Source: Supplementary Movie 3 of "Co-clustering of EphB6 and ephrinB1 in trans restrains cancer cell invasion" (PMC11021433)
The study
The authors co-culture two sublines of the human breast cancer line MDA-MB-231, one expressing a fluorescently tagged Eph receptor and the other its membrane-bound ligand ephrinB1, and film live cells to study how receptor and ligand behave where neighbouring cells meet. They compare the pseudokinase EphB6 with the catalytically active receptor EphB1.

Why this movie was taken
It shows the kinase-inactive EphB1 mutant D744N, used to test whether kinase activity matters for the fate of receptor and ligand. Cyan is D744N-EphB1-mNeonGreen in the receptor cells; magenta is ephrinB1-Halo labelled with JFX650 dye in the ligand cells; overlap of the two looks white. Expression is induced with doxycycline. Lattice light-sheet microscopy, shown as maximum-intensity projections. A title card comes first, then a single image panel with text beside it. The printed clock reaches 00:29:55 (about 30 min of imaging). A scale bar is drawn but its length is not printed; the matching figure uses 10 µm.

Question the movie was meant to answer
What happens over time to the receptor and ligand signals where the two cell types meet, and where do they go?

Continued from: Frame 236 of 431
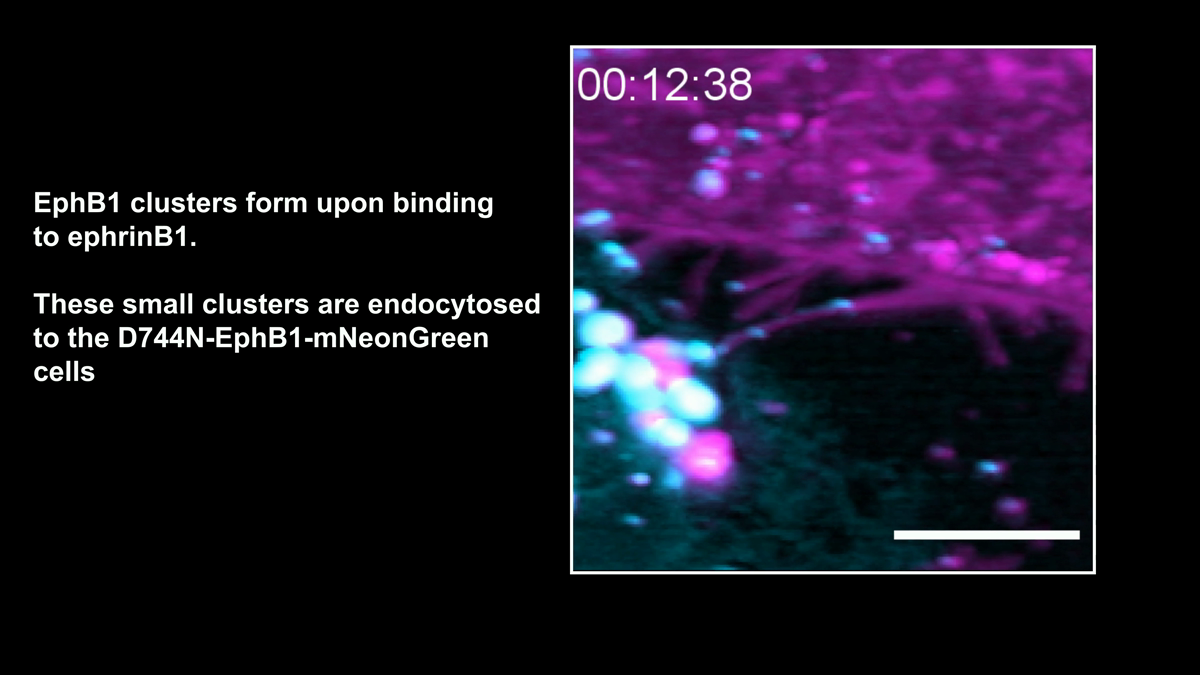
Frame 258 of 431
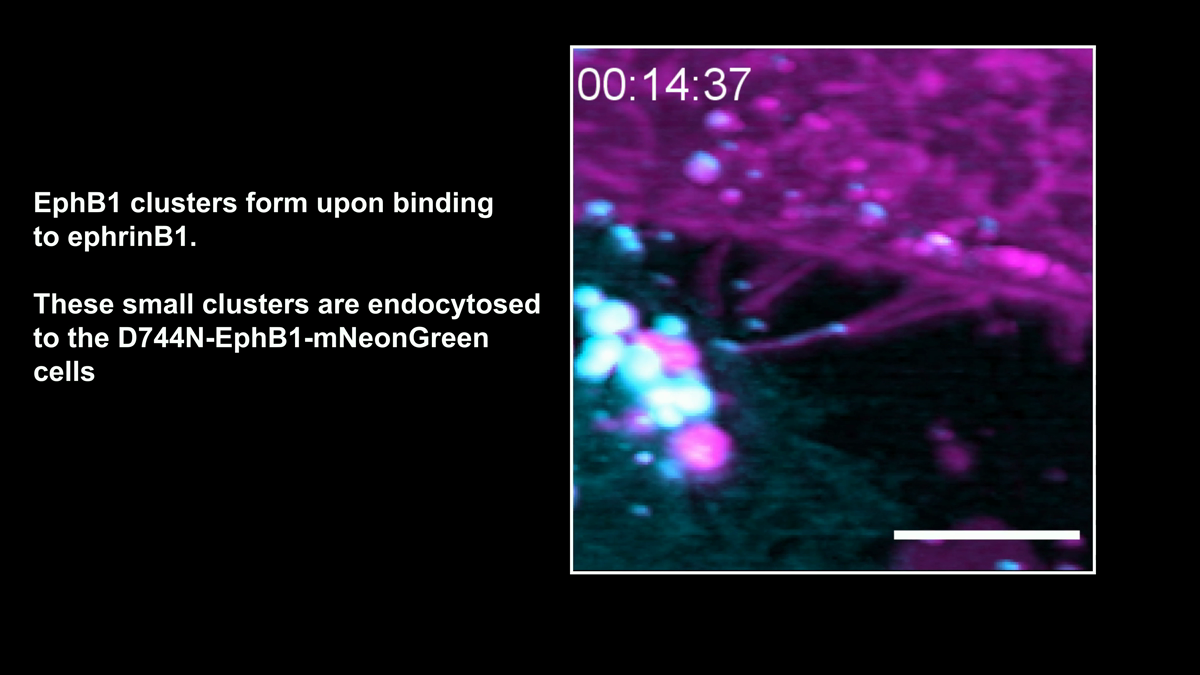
The kinase-dead receptor stays on the ligand cell's fibre while the body that fibre was touching moves away, so this contact did not end in visible uptake. Until 13:18 the receptor-rich body is drawn to a point toward the straight fibre end, as if tethered and under tension. By 13:57 a small D744N-EphB1 cluster at the fibre end can be told apart from the rounder body. The body then retreats inward and their separation grows from about 1 to 3 µm in 40 s (if the bar is 10 µm), while the fibre sags, as expected once a pulling attachment lets go. The cluster could be receptor torn from the body, or a tip cluster previously hidden by overlap; either would favour a surface tether over an endosome for part of this body.

A receptor punctum that seemed to sit partway along this fibre stays put as the fibre swings away, so it was probably only overlapping it. The large bodies persist.

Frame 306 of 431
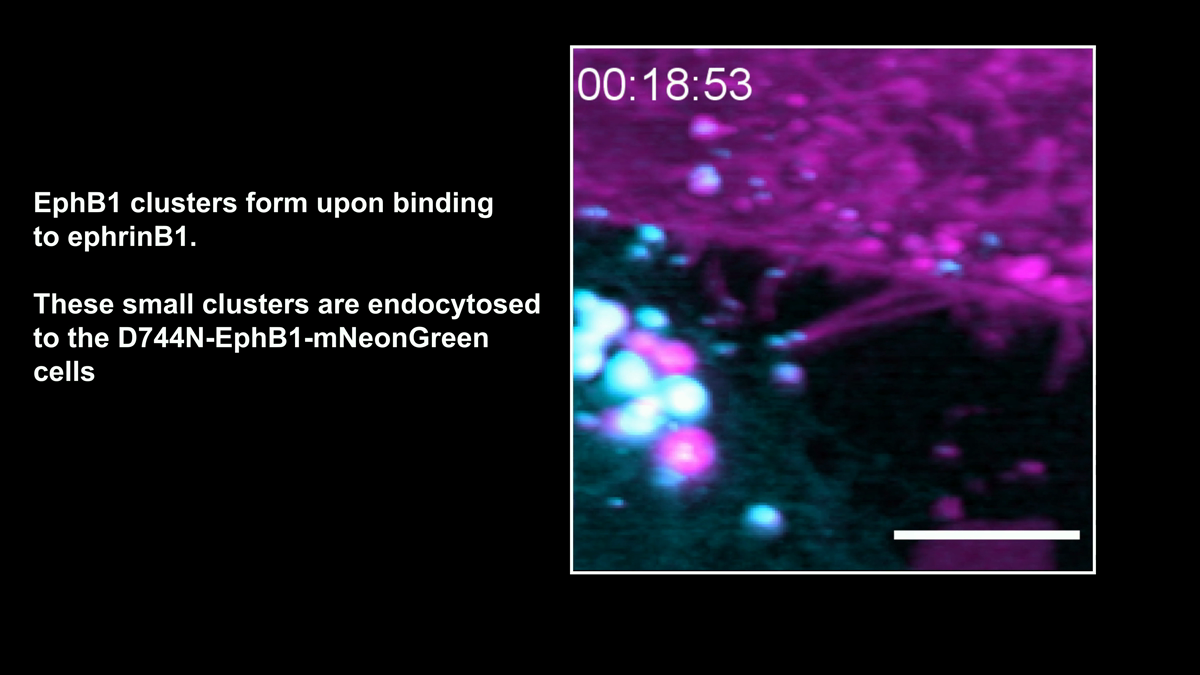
The ligand cell draws back its longest ephrinB1 fibre, and the kinase-dead receptor partly separates from it. After kinking at 15:17, the visible shaft shortens by roughly 2.5 µm (if the bar is 10 µm), leaving a small D744N-EphB1 cluster near the former tip. Cleavage or membrane tearing could free such a cluster, but the receptor cell may simply hold it on a dim, thin process. Other clusters stay on the shortened fibre.

The receptor cell's store meanwhile sends a vesicle outward. A double-labelled punctum bulges from the flank of an ephrinB1-rich body by 15:33, stands clear by 15:57, and hovers there for about two minutes, at times touching the body again. By 17:57 it darts about 3 µm outward in 8 s, then lingers near the fibre end. Its two labels keep a similar balance throughout, so it is probably one object. A vesicle leaving the store fits best; this is outward traffic, not filmed uptake.

Deeper in the receptor cell, a bright cargo, perhaps the one that left at 12:00, returns, moves inward, then darts sideways without reaching the large bodies. These jostle and overlap but persist.

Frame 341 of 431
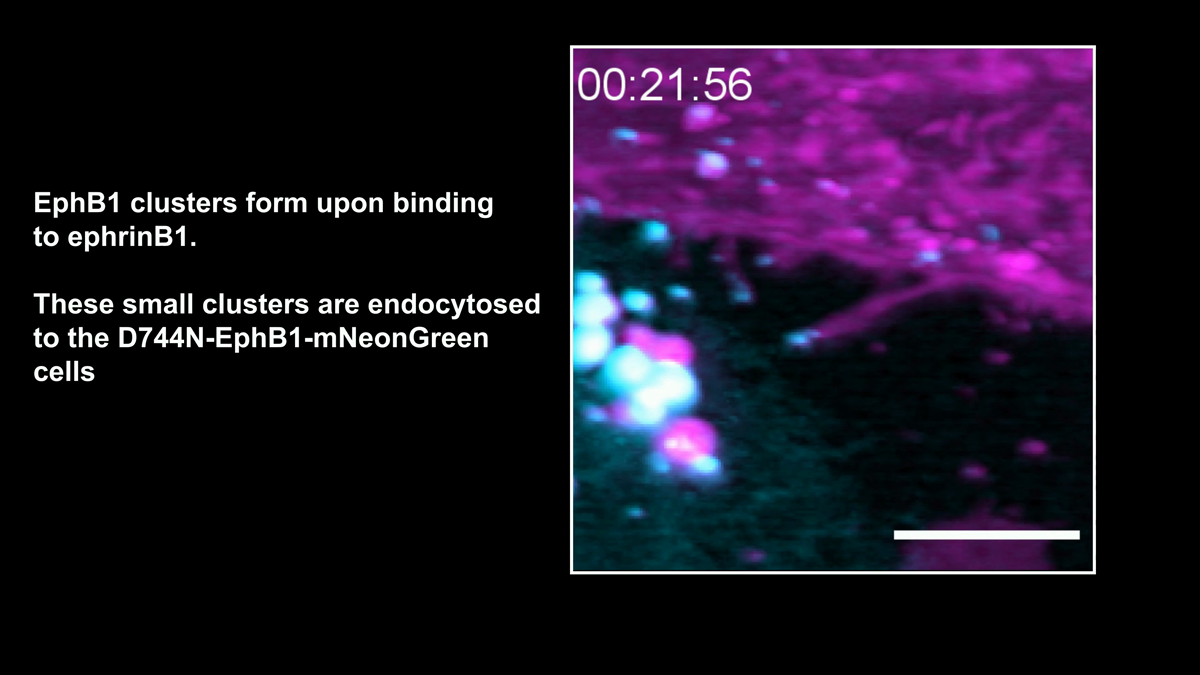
The receptor cell takes back the vesicle that had gone out to the fibre end, so this inward run is a return to the store rather than fresh uptake. From 19:17 the double-labelled punctum moves about 3.4 µm in 32 s (if the bar is 10 µm) and lies at the edge of the large bodies by 19:57. Its ephrinB1 signal holds nearly steady, while its D744N-EphB1 signal dips and recovers, so lasting acid quenching is not supported. It is hidden at 20:20, visible again at 20:28, and by 20:36 only a point on the largest body remains. Fusion would explain this, though it could have slipped behind.

The bright cargo also comes in. It touches the outermost ephrinB1-rich body at about 19:41, backs off, and by 20:28 rests against it, still distinct through 21:56, which looks like docking.

On the longest fibre, D744N-EphB1 compacts at the tip by 19:57, then stretches again, while a shorter fibre gains receptor at its end. At the ligand cell's edge, the smaller part of a paired receptor cluster leaves by 21:48 and moves nearly 2 µm inward in 8 s, a better candidate for contact-derived uptake.

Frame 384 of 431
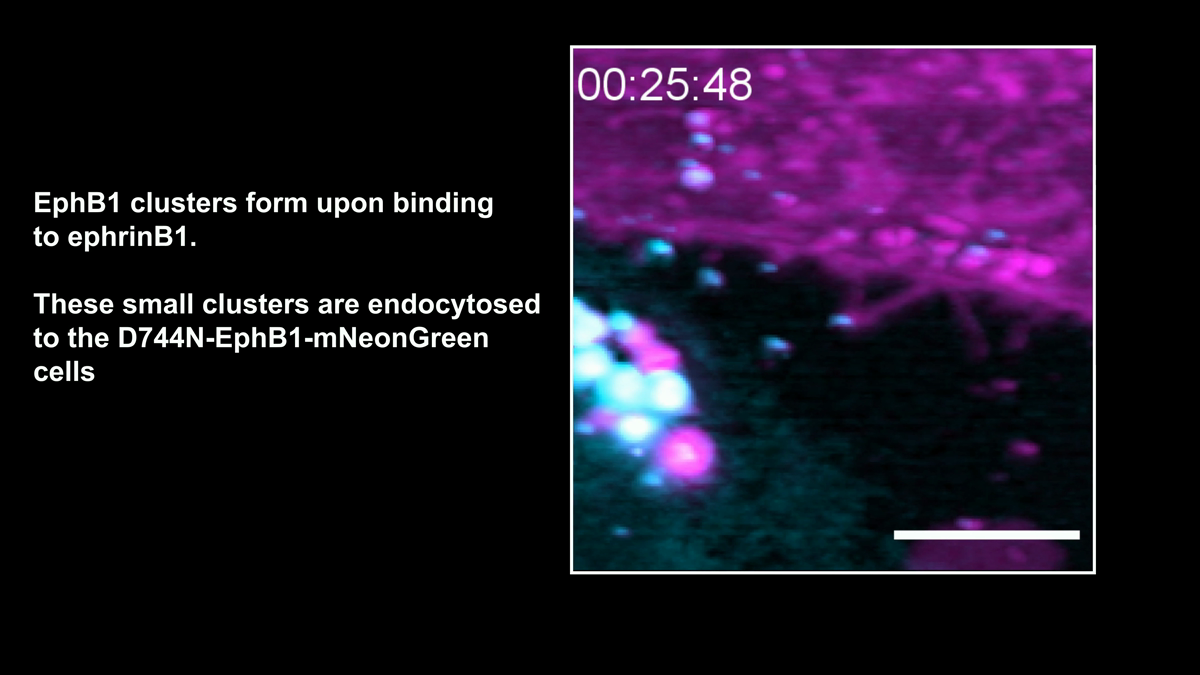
The receptor cell now carries a small contact-side cluster to its store. A D744N-EphB1 cluster beside the ligand cell's edge shows two parts by 23:32. At 24:28 the smaller, with little ephrinB1, separates, pauses, then moves about 4.4 µm in 24 s (if the bar is 10 µm) to an ephrinB1-rich body by 25:08, and is gone by 25:24. Endocytosis, motor transport and fusion would explain this, although the cluster may already have been internal at the edge, and it may finally have slipped behind the body.

The ligand cell leaves other clusters behind as its fibres withdraw. By 22:36 the receptor at the longest fibre's tip has divided in two. One part stays on the fibre end; the other, with some ephrinB1, stays almost still while the gap grows from about 1.7 to 3.8 µm by 25:48. A shorter fibre's shaft fades, likewise leaving a double-labelled cluster. Membrane scission or ephrinB1 cleavage would explain both, though dim threads may remain. Neither moves to the large bodies, so release is not yet uptake.

The bright cargo's docking was temporary: it slides around the ephrinB1-rich body, is about 3.5 µm away by 23:08, and leaves the field by 24:28.

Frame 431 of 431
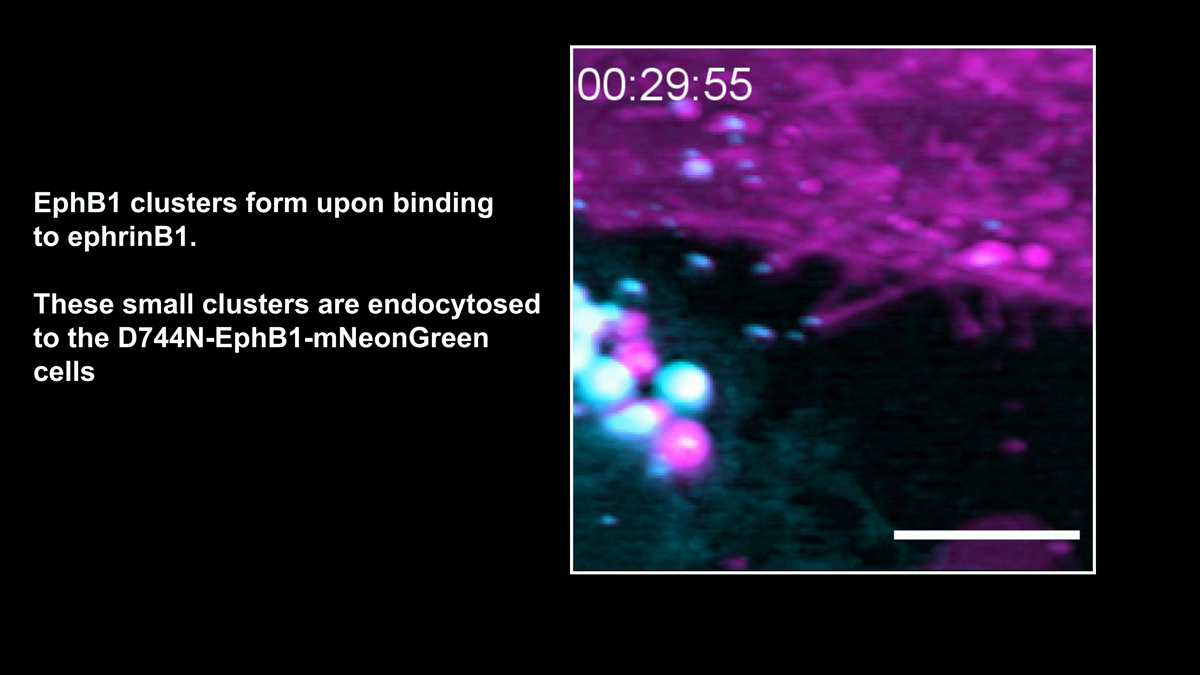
The receptor cell draws a second edge-side complex toward its store, by a wandering route. The D744N-EphB1-rich cluster with some ephrinB1 stays beside the ligand cell's edge until 27:07, touches that edge again at 27:47–27:55, swings sideways by several micrometres, and ends about 2.5 µm closer to the large bodies by 29:55 (if the bar is 10 µm). Both labels stay constant, so it travels as one unit. Endocytosis followed by motor transport would fit, but surface flow is possible, and neither pinch-off nor fusion is seen.

The ligand cell re-extends its longest fibre, so the earlier withdrawal was reversible. The gap to the abandoned cluster shrinks to about 2.3 µm by 28:27, perhaps along a surviving thread, which weakens the case for a broken bridge. By 29:55 a small receptor punctum sits between them, shed from the tip.

Within the store, the receptor-rich body slides onto the largest body by 28:35, and from 28:59 shows only as a tapered end, either fusing or overlapping. Other large bodies shift apart but persist. Clustering and probably inward trafficking proceed without EphB1's kinase activity, while double-labelled puncta over the ligand cell leave opposite-direction uptake unresolved.

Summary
EphrinB1 on ligand cells binds D744N-EphB1 on receptor cells across fine bridging fibres. Binding gathers the receptor into clusters that the receptor cell can probably engulf with ligand. At 00:00 the cells are already joined, and the receptor cell holds large double-labelled bodies, probably endosomes filled before filming.

Over 30 min the fibres slide, bow, retract and re-extend while receptor clusters remain on them, and compaction at tips is reversible (by 04:31). A few small clusters do go in: one parts from a fibre, reaches an ephrinB1-rich body and is no longer separate by 01:52; one leaves the ligand cell's edge at 24:28, runs about 4.4 µm in 24 s (if the bar is 10 µm) to another such body and is gone by 25:24. Traffic also runs outward: a double-labelled punctum leaves the store by 15:57, visits a fibre end and returns by 19:57. From 22:36 a cluster splits from the longest fibre's tip and stays behind as the fibre withdraws, though a dim thread may remain. After 27:07 another edge cluster wanders closer to the bodies, which shift but mostly persist.

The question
Partly. Receptor and ligand signals cluster on the bridging fibres, and some complexes probably move into the receptor cell, joining a long-lived store of double-labelled bodies. Frame 93 shows that store and the bridges already present; frames 107–114 and 369–380 show the two small clusters reaching it, and frames 398–431 a third approaching. Both arriving clusters are receptor-rich with weak ephrinB1, so transfer of ligand with them is less certain. No complex is followed through a resolved pinch-off and a proven fusion, and projection cannot prove a punctum is internal. "Does undergo endocytosis" is therefore supported but not demonstrated here. Clustering clearly does not require EphB1's own catalysis, although other kinases could contribute. The companion movie of active EphB1 also shows receptor at fibre tips and bright bodies present from the start, so the mutant has no obvious defect, whereas the EphB6 movie shows long receptor-coated bridges that persist. One field of each cannot give rates.

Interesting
1. At least two large bodies stay ephrinB1-dominated and receptor-poor beside double-labelled neighbours (frames 93–431). Acid may quench mNeonGreen, or receptor may be sorted away or degraded. The difference is clear, its cause is not. Bafilomycin, LysoTracker and an acid-resistant receptor tag would separate these.

2. Most stored bodies touch for 30 min without obvious merging, and the bright cargo repeatedly approaches and leaves, whereas small clusters vanish on arrival and one receptor-rich body may join the largest after 28:35. Fusion, rather than transport, may be limiting for large compartments, perhaps because they differ in maturity. Confidence is moderate, since overlap hides contacts. Rab5, Rab7 and LAMP1 markers, dextran loading and full 3D tracking would test it.

3. Round double-labelled puncta persist over the ligand cell (frames 93–431). They could be reverse trans-endocytosis, receptor fragments left on the surface, or overlying receptor-cell processes. In HeLa co-cultures about half of EphB2/ephrinB1 vesicles entered the ephrinB1 cells (PMC6781437). Their presence is clear, but their location is uncertain. Z-sections with membrane markers for each cell, a surface-only quencher, and endocytosis blocked in one cell type at a time would locate them and show the direction.

